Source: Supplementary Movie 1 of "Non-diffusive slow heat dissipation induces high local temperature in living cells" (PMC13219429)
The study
The authors heat a small spot inside living cells with a focused infrared laser (1480 nm, absorbed by water) and follow temperature over time with fluorescent thermometers, to study how heat dissipates in cells. Liposomes serve as a cell-free comparison.

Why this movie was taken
It shows the comparison sample, a single liposome (DOPC lipid membrane) filled with sucrose solution containing Rhodamine B-labelled dextran. No cells are present. The liposome sits in a microfabricated well (SU-8, nominally 20 µm wide and 50 µm deep) in glucose solution, used to keep it in view during heating. Confocal fluorescence is shown in grey; Rhodamine B inside the liposome reports temperature, dimming as it gets warmer (about 2% per °C). Single panel, no scale bar. The printed clock runs from 0.00 to 20.02 s, about 0.07 s per frame. The laser is switched on and off during the recording; in the matching experiment it was on for 5 s at 0.83 mW, but the settings and switching times for this movie are not stated.

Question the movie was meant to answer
How does the fluorescence inside a liposome behave over time before, during and after local laser heating?

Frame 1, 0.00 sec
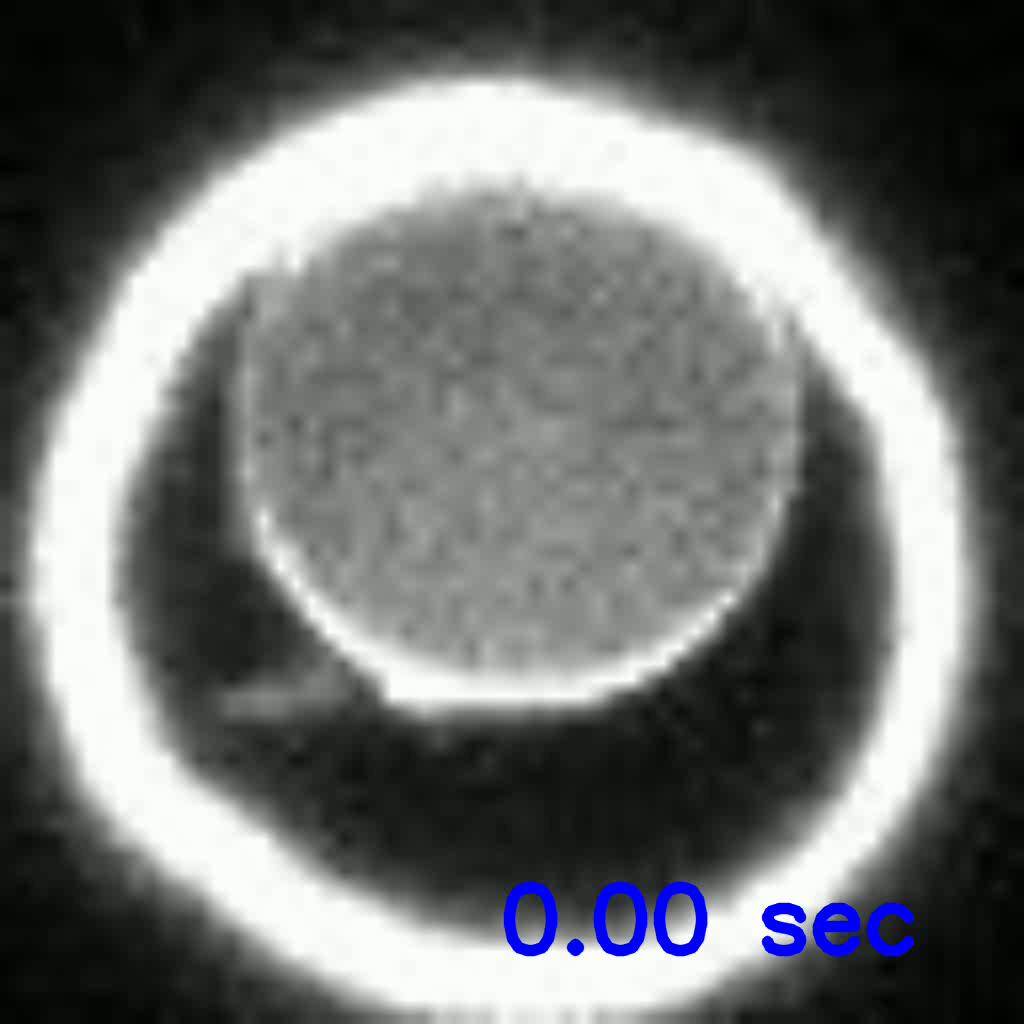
This is a cell reduced to a membrane and a watery lumen: one DOPC bilayer enclosing sucrose solution and Rhodamine B-dextran, with no organelles, crowded protein or metabolism. The bilayer keeps the large dextran inside, so the dye should remain in the lumen as a thermometer. As the solution warms, excited Rhodamine B loses more energy without emitting light, dimming by about 2% per °C. Water absorbs the infrared laser, and heat should spread by conduction through lumen, thin membrane and surrounding glucose. In water, heat crosses micrometres in well under a millisecond to milliseconds, far faster than one frame, so the liposome shows how simple solution heats and cools, for comparison with cytoplasm.

The liposome now appears intact and probably at baseline, although the laser timing is not given. Its lumen is filled fairly evenly with dye, while the surrounding glucose is dark, so there is no obvious leak. It rests against one side of the well and spans roughly 14 µm if the well's inner width is 20 µm. The brighter rim on its free side may be dye adsorbed to the membrane or extra lipid, and the faint strand beside it could be a lipid tether. The saturated well wall cannot be read as temperature. A single frame gives no temperature change; this lumen brightness is the reference.

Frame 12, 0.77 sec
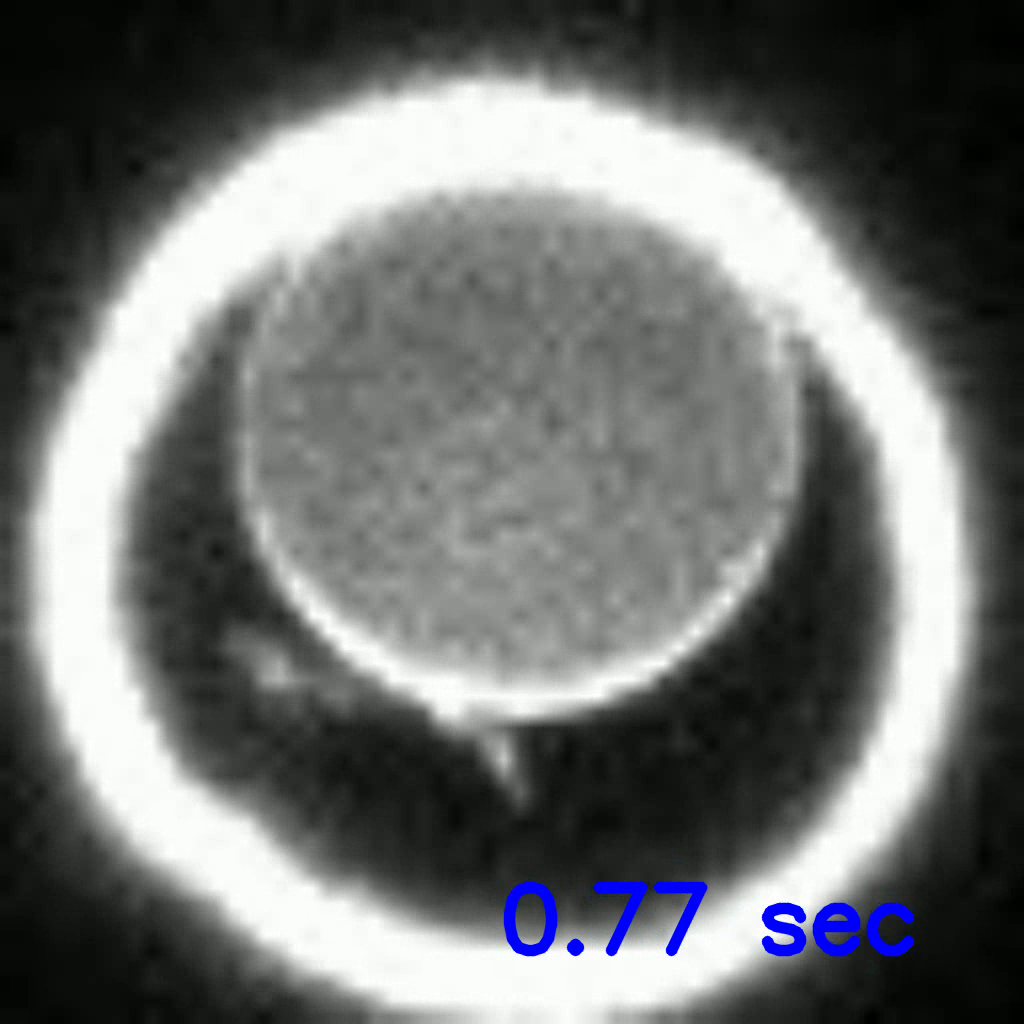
The lumen appears to be still at its starting temperature, while loose membrane on the liposome's outside moves. Rhodamine B brightness in the lumen shows no dimming beyond pixel noise, and no darker spot forms. Since water would warm well within one frame, the laser is probably still off, although a rise of a degree or so could hide in the noise by eye.

The faint strand beside the liposome breaks up into a compact patch by about 0.3 s. A second strand, attached at a small bump on the bright rim, shows only faintly at first and then becomes clear by 0.63 to 0.77 s, reaching about 2 to 3 µm into the glucose. These are probably floppy lipid tubules swinging through the thin confocal slice under thermal motion, rather than new growth. Their attachment favours excess lipid as part of the rim's brightness. The round outline and dark glucose show no obvious leak.

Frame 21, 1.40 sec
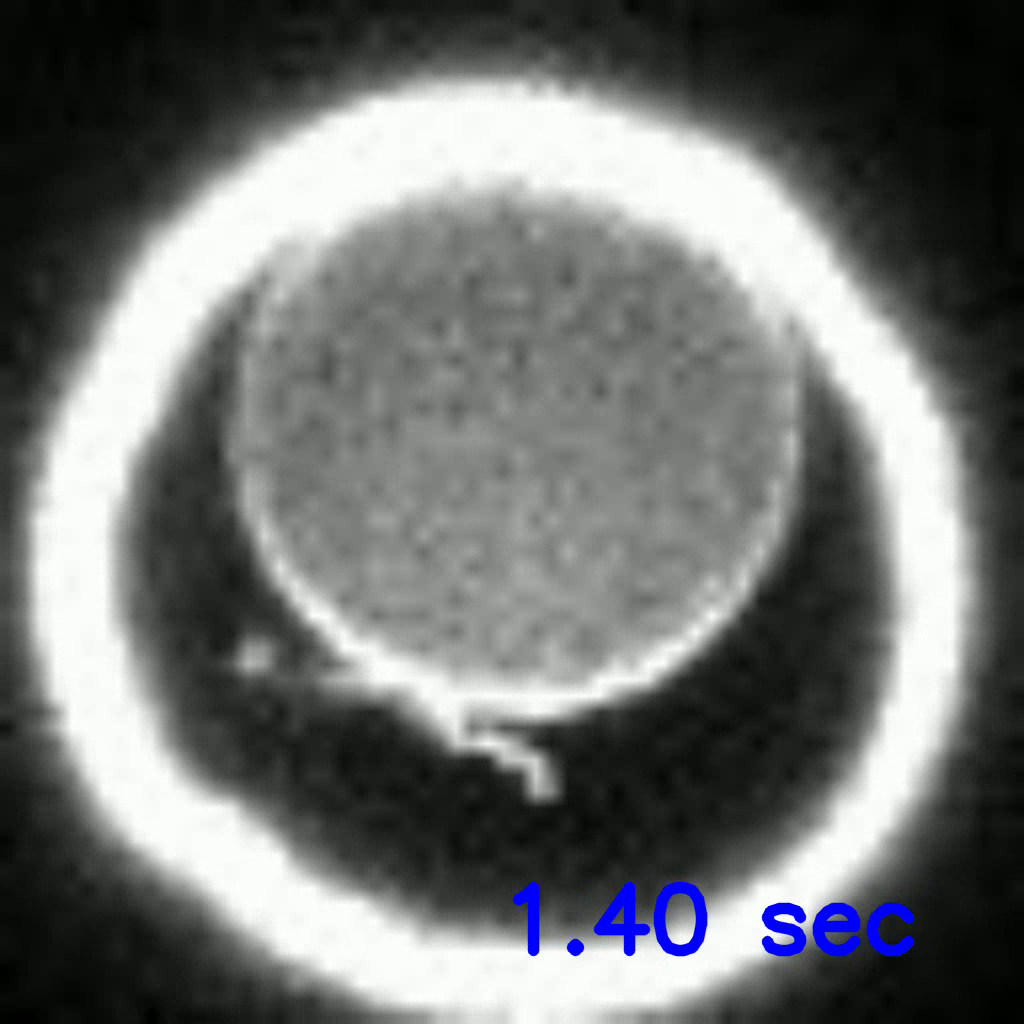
The lumen still shows no sign of heating, and the loose lipid outside the bilayer keeps fluctuating. Rhodamine B brightness stays within its frame-to-frame noise, without a local dark spot, so the laser is probably still off. The lumen's slightly brighter free side was already present at 0.77 s, so it does not report new warming.

The tubule beneath the liposome shortens by 0.98 s, fades almost completely at 1.12 s, then returns by 1.26 s and is sharply bent at 1.40 s. Recovery within about 0.15 s fits a flexible tether swinging through the optical slice; growth or retraction would more likely give a steady change in length. Bending within 2 to 3 µm suggests a thin, soft lipid tube, easily flexed by thermal motion. A faint strand now intermittently links the neighbouring patch to the rim, so the strand I described as breaking up probably just left focus.

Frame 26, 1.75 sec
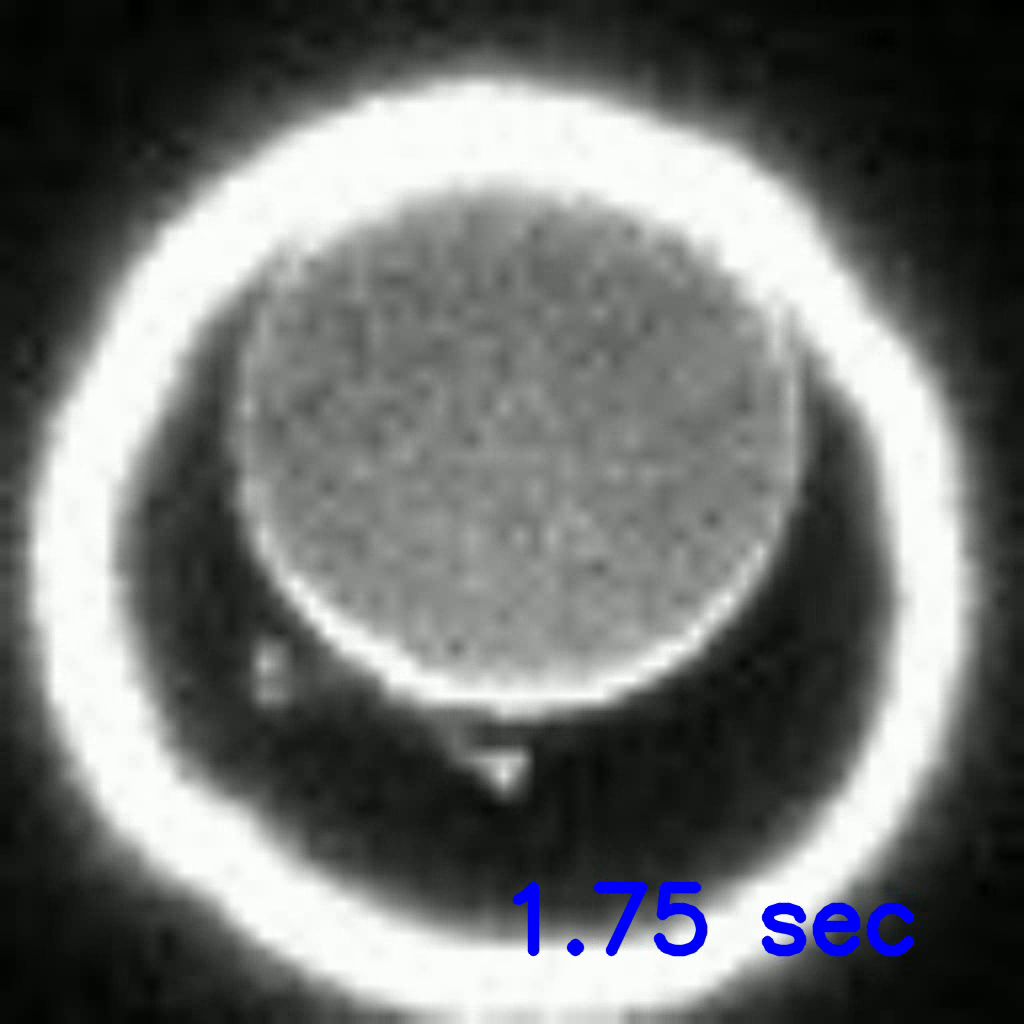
The dye-filled lumen still shows no sign of warming, so the laser is probably still off and this remains baseline. Rhodamine B brightness varies only at the level of pixel noise, the liposome stays against the well wall, and no dye spills into the glucose.

The loose membrane underneath curls back toward its parent bilayer. The tubule bent at 1.40 s is straighter at 1.47 s, folds near its middle at 1.54 s, and by 1.68 s forms a U about 2 µm wide whose tip lies close to the rim. By 1.75 s only a compact piece and a faint stalk remain in focus. Bending this tightly within about 0.2 s suggests a slack tube, since a tube under strong tension would be held straight. Brownian forces probably suffice, although weak flow could contribute. The tip may only overlap the rim's blurred edge, so this is not evidence of fusion. The neighbouring patch shifts and splits into two spots, probably parts of another strand crossing focus.

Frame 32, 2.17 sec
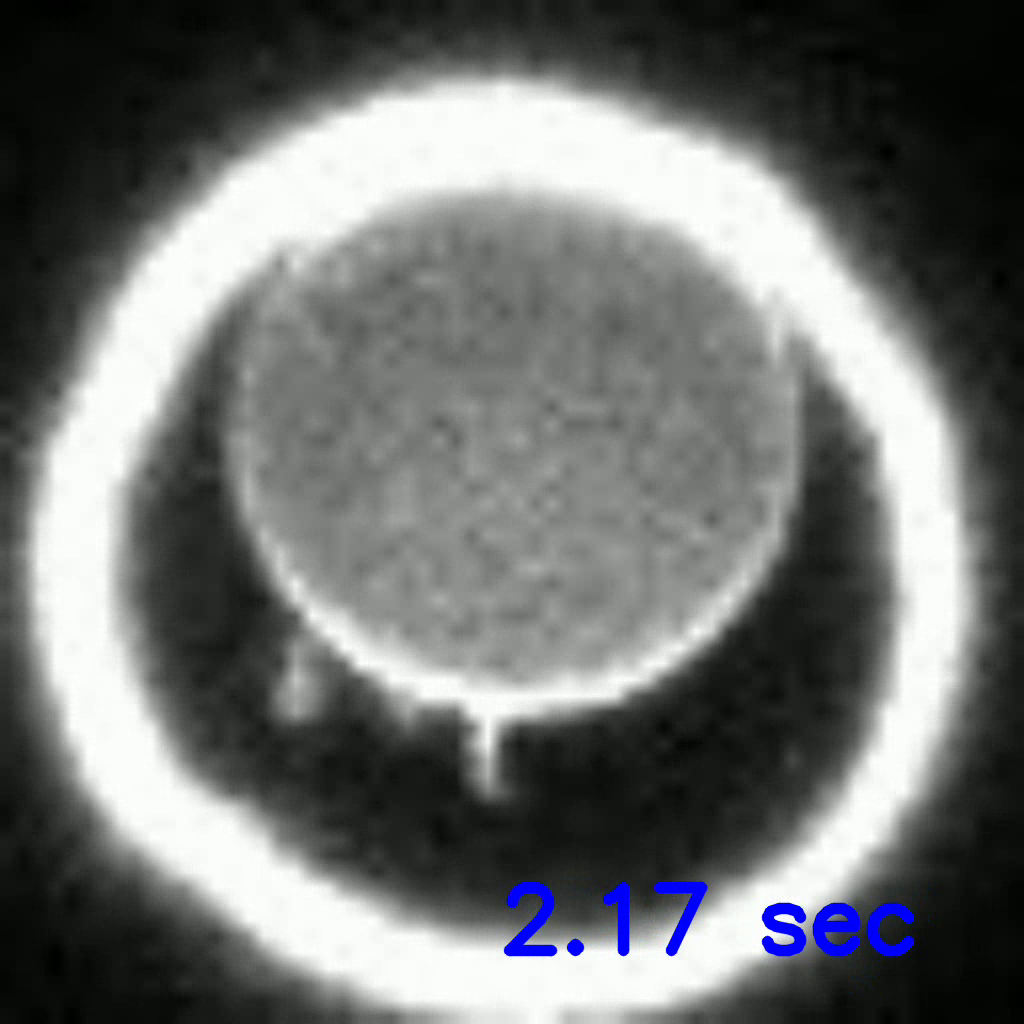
The slack lipid tubule unfolds, while the lumen still shows no warming. It is hooked at 1.82 to 1.89 s, only its tip stays folded at 1.96 s, and by 2.17 s it stands nearly straight, about 2 to 2.5 µm into the glucose. The free end swings out again while the base stays joined to the rim, so its earlier approach to the bilayer was not fusion. Curling and uncurling within half a second fits a soft tube bent by thermal forces, and its similar reach before and after argues against growth.

The tubule's base also shifts roughly 1 µm along the rim. DOPC is fluid at room temperature, so a tether can slide through the bilayer, but slight liposome rotation or tilting through focus could look the same. A faint bump beside it from 2.03 s is probably another lipid piece entering focus. Lumen Rhodamine B varies only within noise, so the laser is probably still off.

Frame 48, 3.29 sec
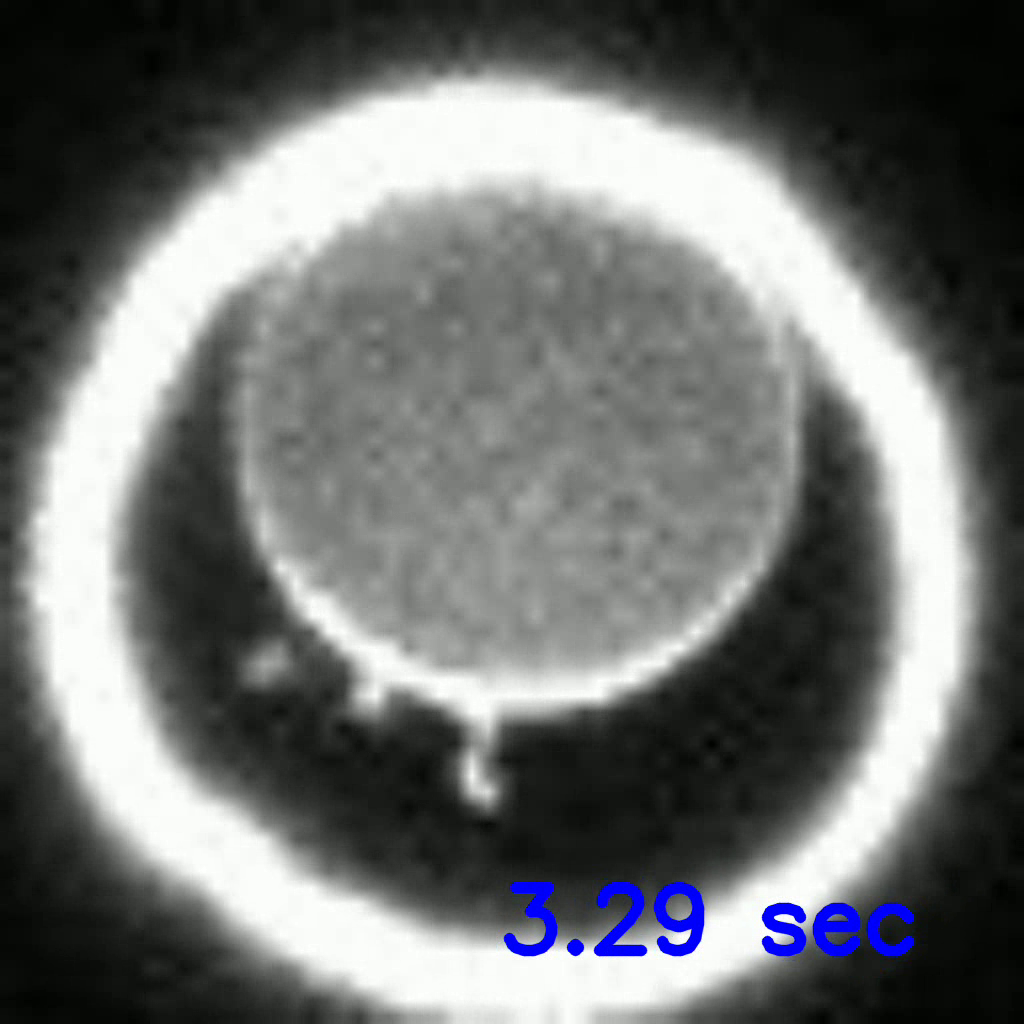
The lumen still gives no convincing sign of heating: Rhodamine B brightness shows no sustained fall or localized dark spot. A rise of about a degree could still escape the eye, but stronger heating is unlikely so far. The bilayer keeps its round outline and the glucose stays dark, so the dye remains enclosed.

The main tubule shortens to a stub about 1 µm long from 2.38 to 2.73 s, then reaches roughly 2 µm again by 2.94 s and has a kinked tip at 3.29 s. The stub looks thick and bright at 2.52 s, as expected if the tube folds or tilts along the viewing axis rather than being absorbed into the bilayer. Its base now stays nearly fixed on the rim, so the earlier shift was not steady sliding. The neighbouring bump separates from the rim in focus at 2.73 s and appears joined again at 3.29 s, probably a second tether whose stalk leaves and re-enters the optical slice. Thermal motion suffices for both.

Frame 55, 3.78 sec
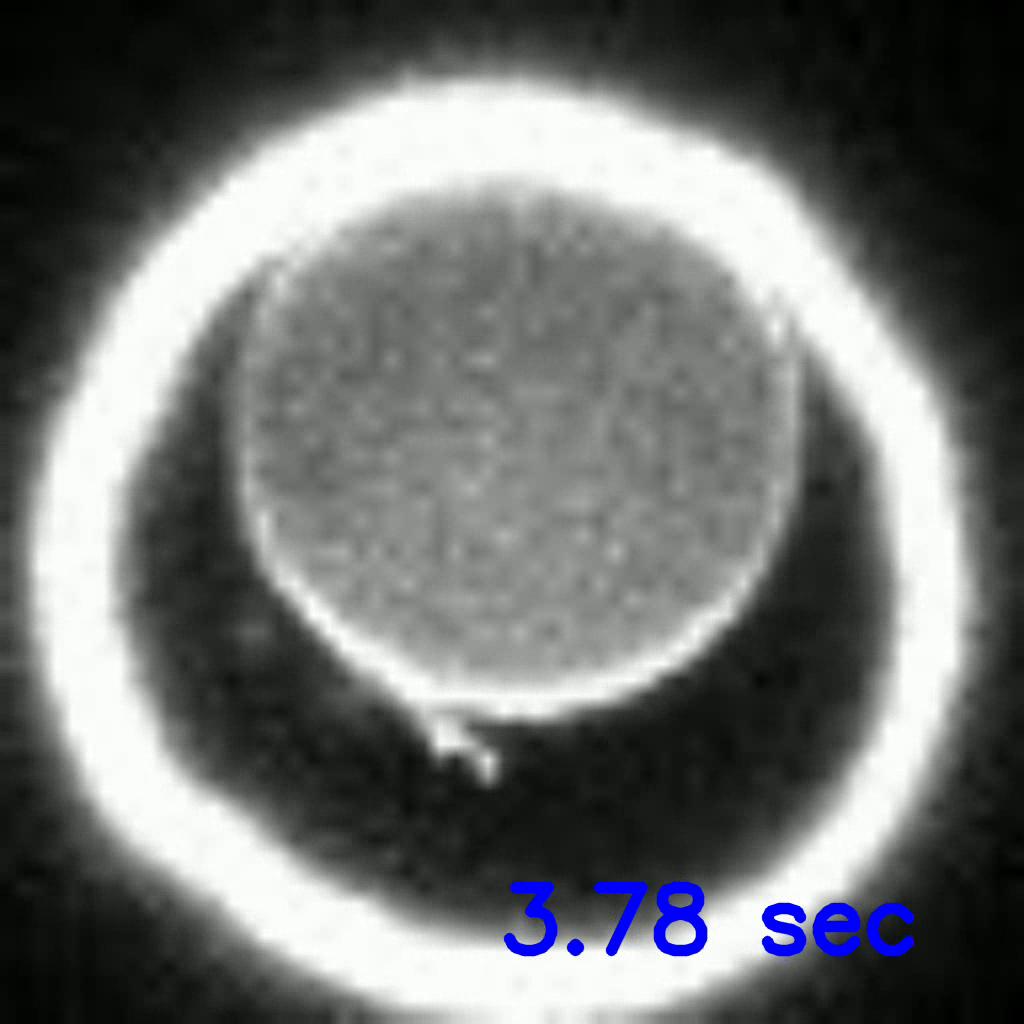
The lumen still shows no warming, as Rhodamine B brightness stays within noise with no dark spot, so this is probably still baseline. The main lipid tubule swings from pointing straight out into the glucose to slanting along the bilayer.

From about 3.43 s its base shifts roughly 1 µm along the rim toward the neighbouring bump, while its free tip stays almost in place and is kinked again by 3.78 s. The bump and the outlying patch fade without moving the same way, which argues against simple in-plane rotation of the liposome. The tubule's foot may slide through the fluid DOPC bilayer, or its lower stalk may lie against the rim and only appear to be displaced. That weakens my earlier suggestion that its base had settled.

The bump is nearly gone by 3.64 s and the patch becomes very faint. Both have left and re-entered focus before, so drift out of the optical slice is likelier than merging with the bilayer.

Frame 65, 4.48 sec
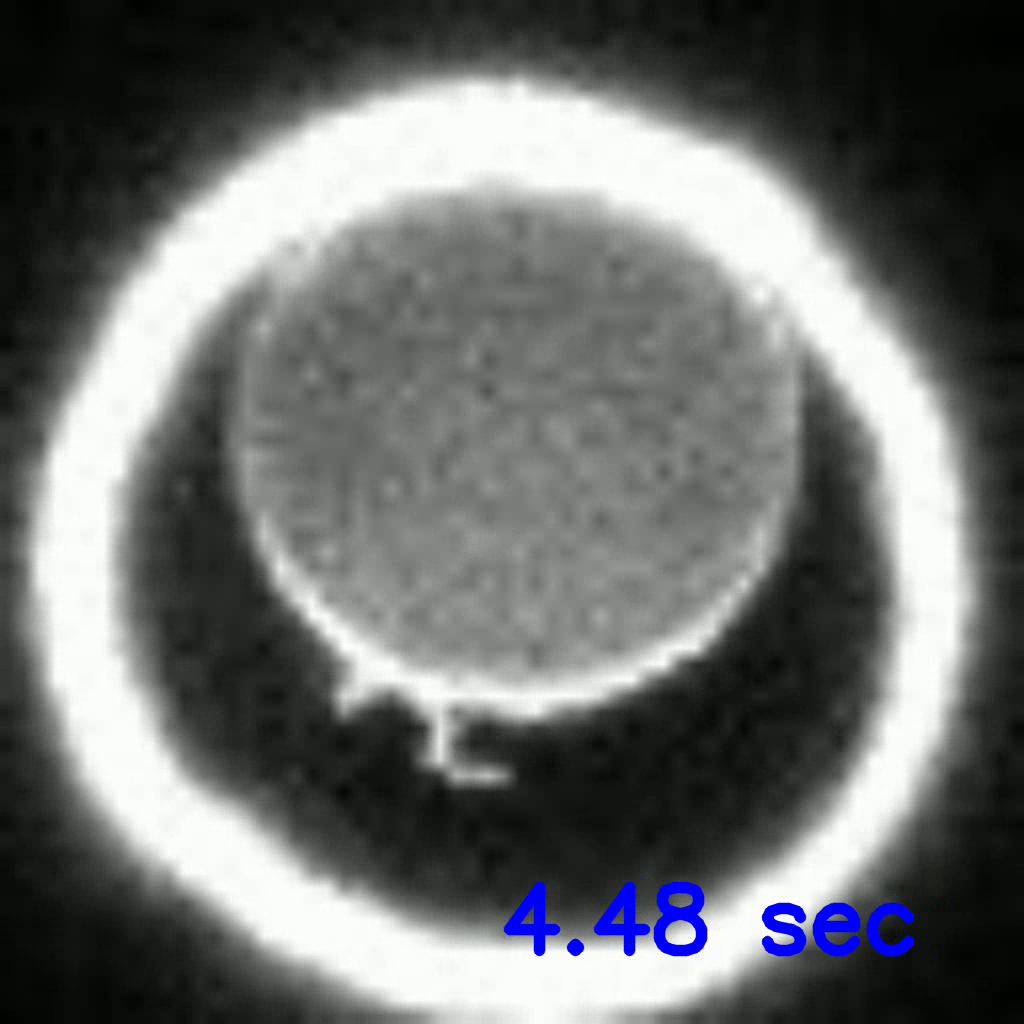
The lumen starts to warm: the laser has probably just switched on, because Rhodamine B dims throughout the lumen in a single step of about 6 to 7% between 4.41 and 4.48 s. At about 2% per °C, that is an average rise of a little over 3 °C. The dimming is uneven, about 11% at the flank between the outlying patch and the wall contact, and about 4% on the opposite side. The hottest water therefore lies at or near that flank, and conduction has already spread milder warming across the whole lumen within one frame, as expected for simple solution. Such a step exceeds frame-to-frame noise of about 0.4% many times over, and neither bleaching nor dye leak would act this fast or in this pattern.

Until then the slack tubule had been peeling off the bilayer. It lies slanted along the rim until about 3.99 s, stands out at its base by 4.13 s, hooks at its tip by 4.27 s, and at 4.48 s forms an L with limbs of roughly 1.5 µm. The folding began before the heating, so thermal bending of a low-tension tube still explains it. As it lifts, its apparent base moves back about half a micrometre, which favours a stalk that had been resting against the rim.

The neighbouring bump is back by 3.99 s, blurs, then is sharp and joined to the rim at 4.48 s, so it had left focus rather than merged.

